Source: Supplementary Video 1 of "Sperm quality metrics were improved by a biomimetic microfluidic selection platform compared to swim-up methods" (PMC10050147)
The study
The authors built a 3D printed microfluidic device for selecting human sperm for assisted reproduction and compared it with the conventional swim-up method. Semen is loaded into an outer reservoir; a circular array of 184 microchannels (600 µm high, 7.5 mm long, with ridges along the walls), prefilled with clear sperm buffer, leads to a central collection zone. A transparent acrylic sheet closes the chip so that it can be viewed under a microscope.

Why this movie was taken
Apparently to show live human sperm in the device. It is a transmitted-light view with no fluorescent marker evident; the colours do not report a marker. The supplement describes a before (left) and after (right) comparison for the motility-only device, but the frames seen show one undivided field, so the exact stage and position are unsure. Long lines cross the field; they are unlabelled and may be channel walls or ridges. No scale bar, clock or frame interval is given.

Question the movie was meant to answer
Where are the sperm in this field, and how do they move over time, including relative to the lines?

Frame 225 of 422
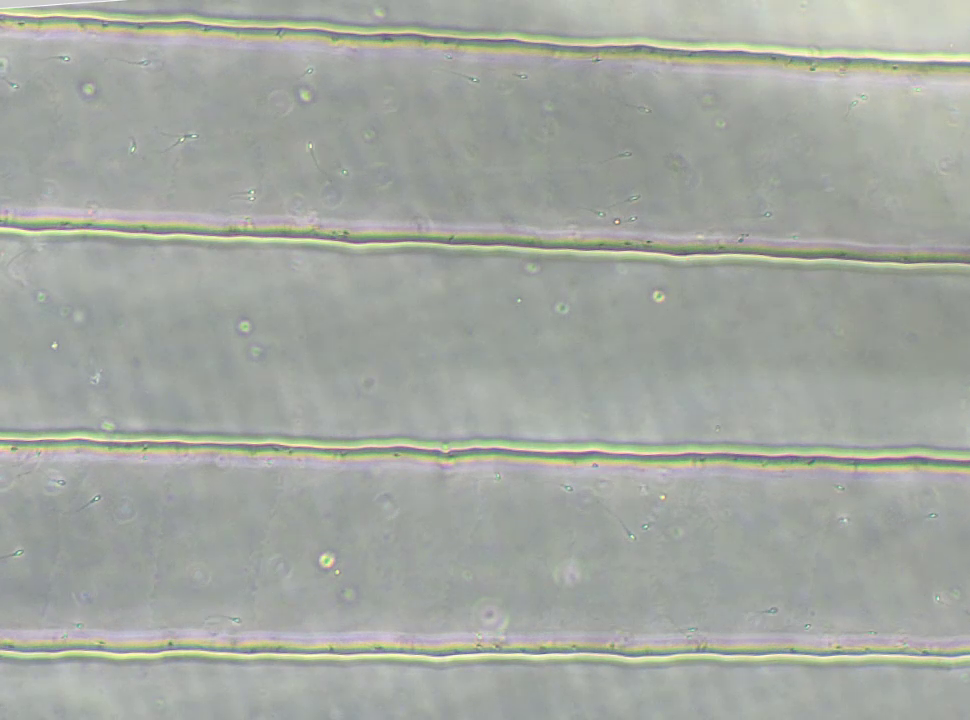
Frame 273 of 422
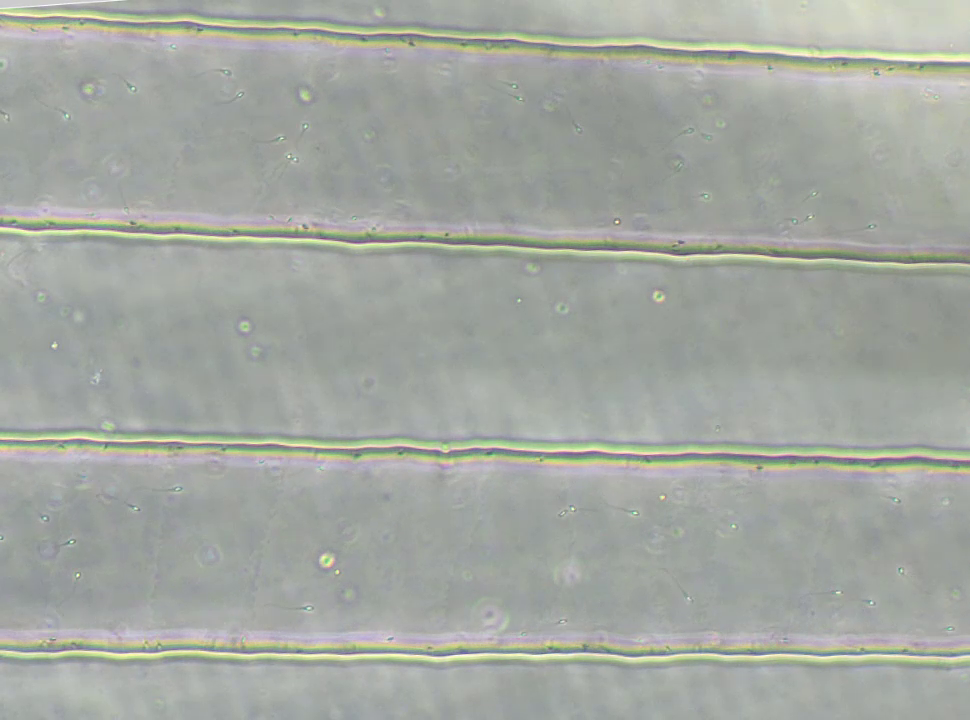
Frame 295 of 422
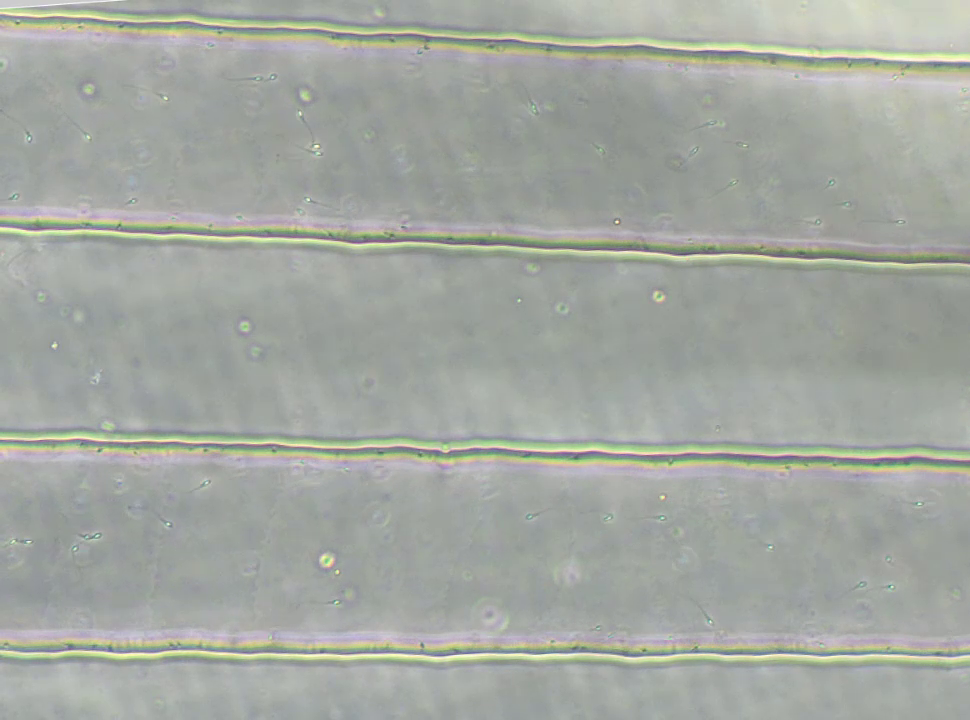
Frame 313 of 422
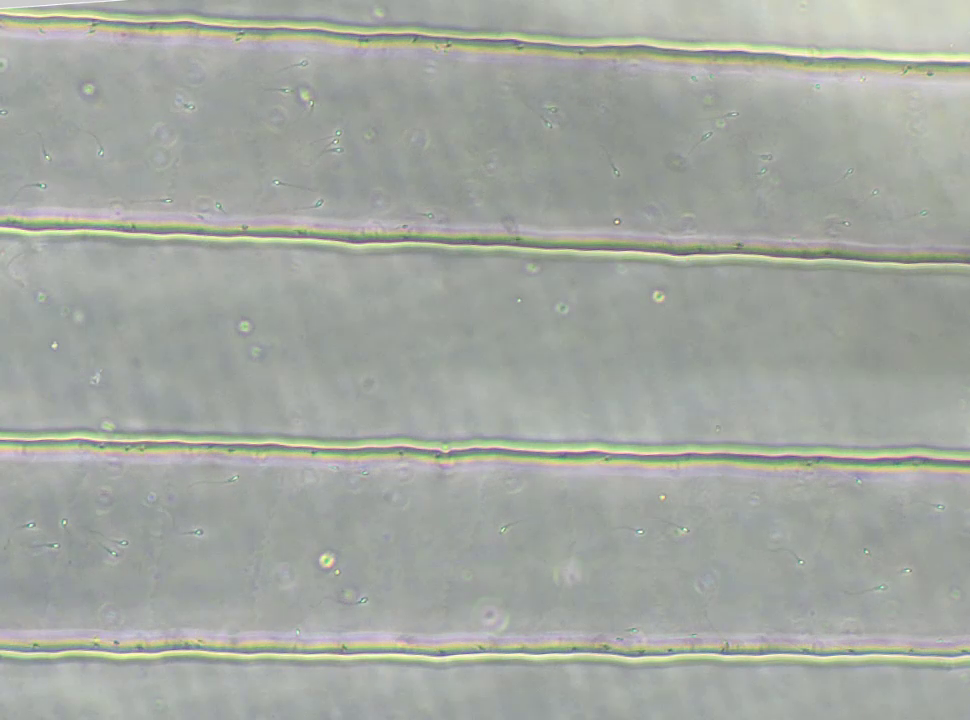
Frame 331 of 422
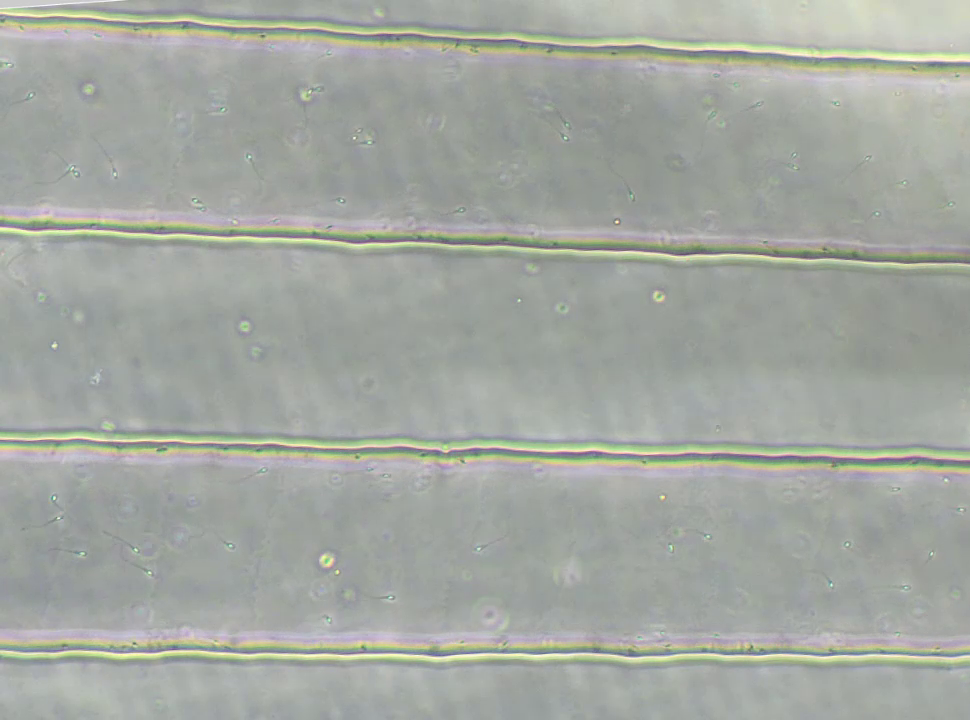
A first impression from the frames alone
A wall-side forward sperm appears to turn about a right angle, cross the whole channel and end up running backward. A head just inside the lower wall gains length at frames 205-225, then nearly stops gaining length around 229-241. What looks like the same cell then climbs almost perpendicular to the channel (253-349), slips slightly backward, enters the upper edge (361-373) and runs backward there (395). If the identity holds, this is a visible route from forward to backward travel inside the channel. Backward swimmers would then not need to have entered from the far end. It would also qualify the notes' idea that cells keep their lengthwise direction at walls, because the reversal comes from leaving one wall steeply.

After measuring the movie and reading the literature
One sperm really turned back inside the channel
One human sperm swimming forward in the lower wall's shadow stalled, left the wall almost at a right angle, crossed to the other wall and swam back the way it came; it was not the conspicuous cell just inside the wall, which kept going forward.

What could not be tested comes first. There is no second movie, so repeatability is untested. Nothing here tests cause, and steady curved swimming, my first explanation for the crossing, came out weakened.

The reversal itself is real in one cell, but the first reader started with the wrong one. The conspicuous head just inside the lower wall (A) keeps swimming forward, reaching x=137 by frame 265. The apparent stop came from jumping to a neighbour. That neighbour, B, moves in the dark fringe of the wall. Tracked through the unique frames, it comes forward to x about 60, stalls around frames 203-216, turns from 6 to 81 degrees between frames 200 and 237, crosses the channel, meets the upper wall near frame 368 pointing backward, and leaves by the left edge near frame 400. Kymographs show the arrival and exit independently. A possible early swap with the cell ahead would not matter, since both came forward.

Why B turned is open. Its crossing fits one circle, but turning is uneven: almost none at 242-282, 19 degrees at 289-307 beside other cells within 15-30 px, none at 307-325, more near the upper wall. It bends more than 88% of bulk tracks. Neighbours may therefore have helped. A small wall irregularity lies where it stalled, yet nine other cells passed it.

How common is it? The 17 backward fragments join into about 13 cells. Two are seen switching from forward to backward: B, and an upper-channel cell that swims forward in mid-channel, bends into the lower wall and runs backward along it. Two come in from the far edge. Nine have no visible origin. Only 1 of 13 shows the wall-cross-wall route, and of 98 lower-wall tracks only two reach mid-channel, one of them reversing. So the claim that backward swimmers need not have entered from the far end holds for two cells; that steep wall departure is the usual route is not supported.

The source paper does not show it: keyword passages, all five figures and the supplement text give population measures and schematics. The nearest paper opened, PMC7299960, reports wall lanes, two-way traffic and cells pushed from corners by neighbours in human sperm. The most relevant one, Denissenko 2012, could not be opened. What is left as new is one fully tracked wall-to-wall reversal, assembled from known behaviours and of modest interest.

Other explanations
(1) Identity artefact. For: the reader's A-to-B link is wrong. Against: B itself is tracked forward from x=32 to 62; a possible early swap with cell 196 (7-14 px, frames 179-203) would not matter, as both came forward from the left. Likelihood 0.07. (2) Contact or flow from neighbours. For: 196 is close up to the stall, A overtakes within about 18 px at 225, and the 289-307 bend occurs beside cells 258 and 315. Against: B already heads 30-54 deg at 213-220, before A is alongside; no touching heads seen. Likelihood as a contributor 0.45. (3) Small wall irregularity (about 2 px step near x 60-70). For: B stalls there. Against: nine other tracked cells pass it without turning (one, 152, leaves the wall far downstream). Likelihood as a contributor 0.25. (4) Carried by flow. Against: forward and backward cells share the same walls and heads lead. Likelihood 0.02.

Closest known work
Nearest opened: PMC7299960 (by keyword), human sperm in rectangular microchannels. Same: wall and corner lanes, forward and return traffic, left- and right-turning cells, left-turning cells pushed out of corners by neighbours. Differs: cells are present in chambers at both ends, and no single-cell mid-channel reversal is described in the passages read. PMC4448824 (opened by keyword): modelled scattering at a back-step, about 5-10 deg, far smaller than B's turn; cites Denissenko 2012 for a range of scattering angles. PMC4876399 (opened in part): bull sperm in corners, walls and bulk; no reversal in what was read. PMC3361448 (Denissenko 2012): not in the open collection. PMC8187733: search result only. Left as new: one fully tracked forward-to-backward route, wall to opposite wall.

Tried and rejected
Common handedness: bright bulk tracks are mixed (26 counter-clockwise, 41 clockwise, 37 straight), so no shared chirality. Steady curvature: not borne out, turning is uneven. Track 37 as a second full case: withdrawn. Track 457: a mix of a forward wall cell and an arriving climber. Dim track 342: too blurred. Back-tracing 54 and 73 into frames 1-41: too crowded. Stall as predictor: 8 lower-wall tracks show a stretch with under 5 px advance in 10 unique frames, but B is not among them and three are backward or mixed tracks, so the test missed the known case and proves nothing. No real speeds: no scale or clock.

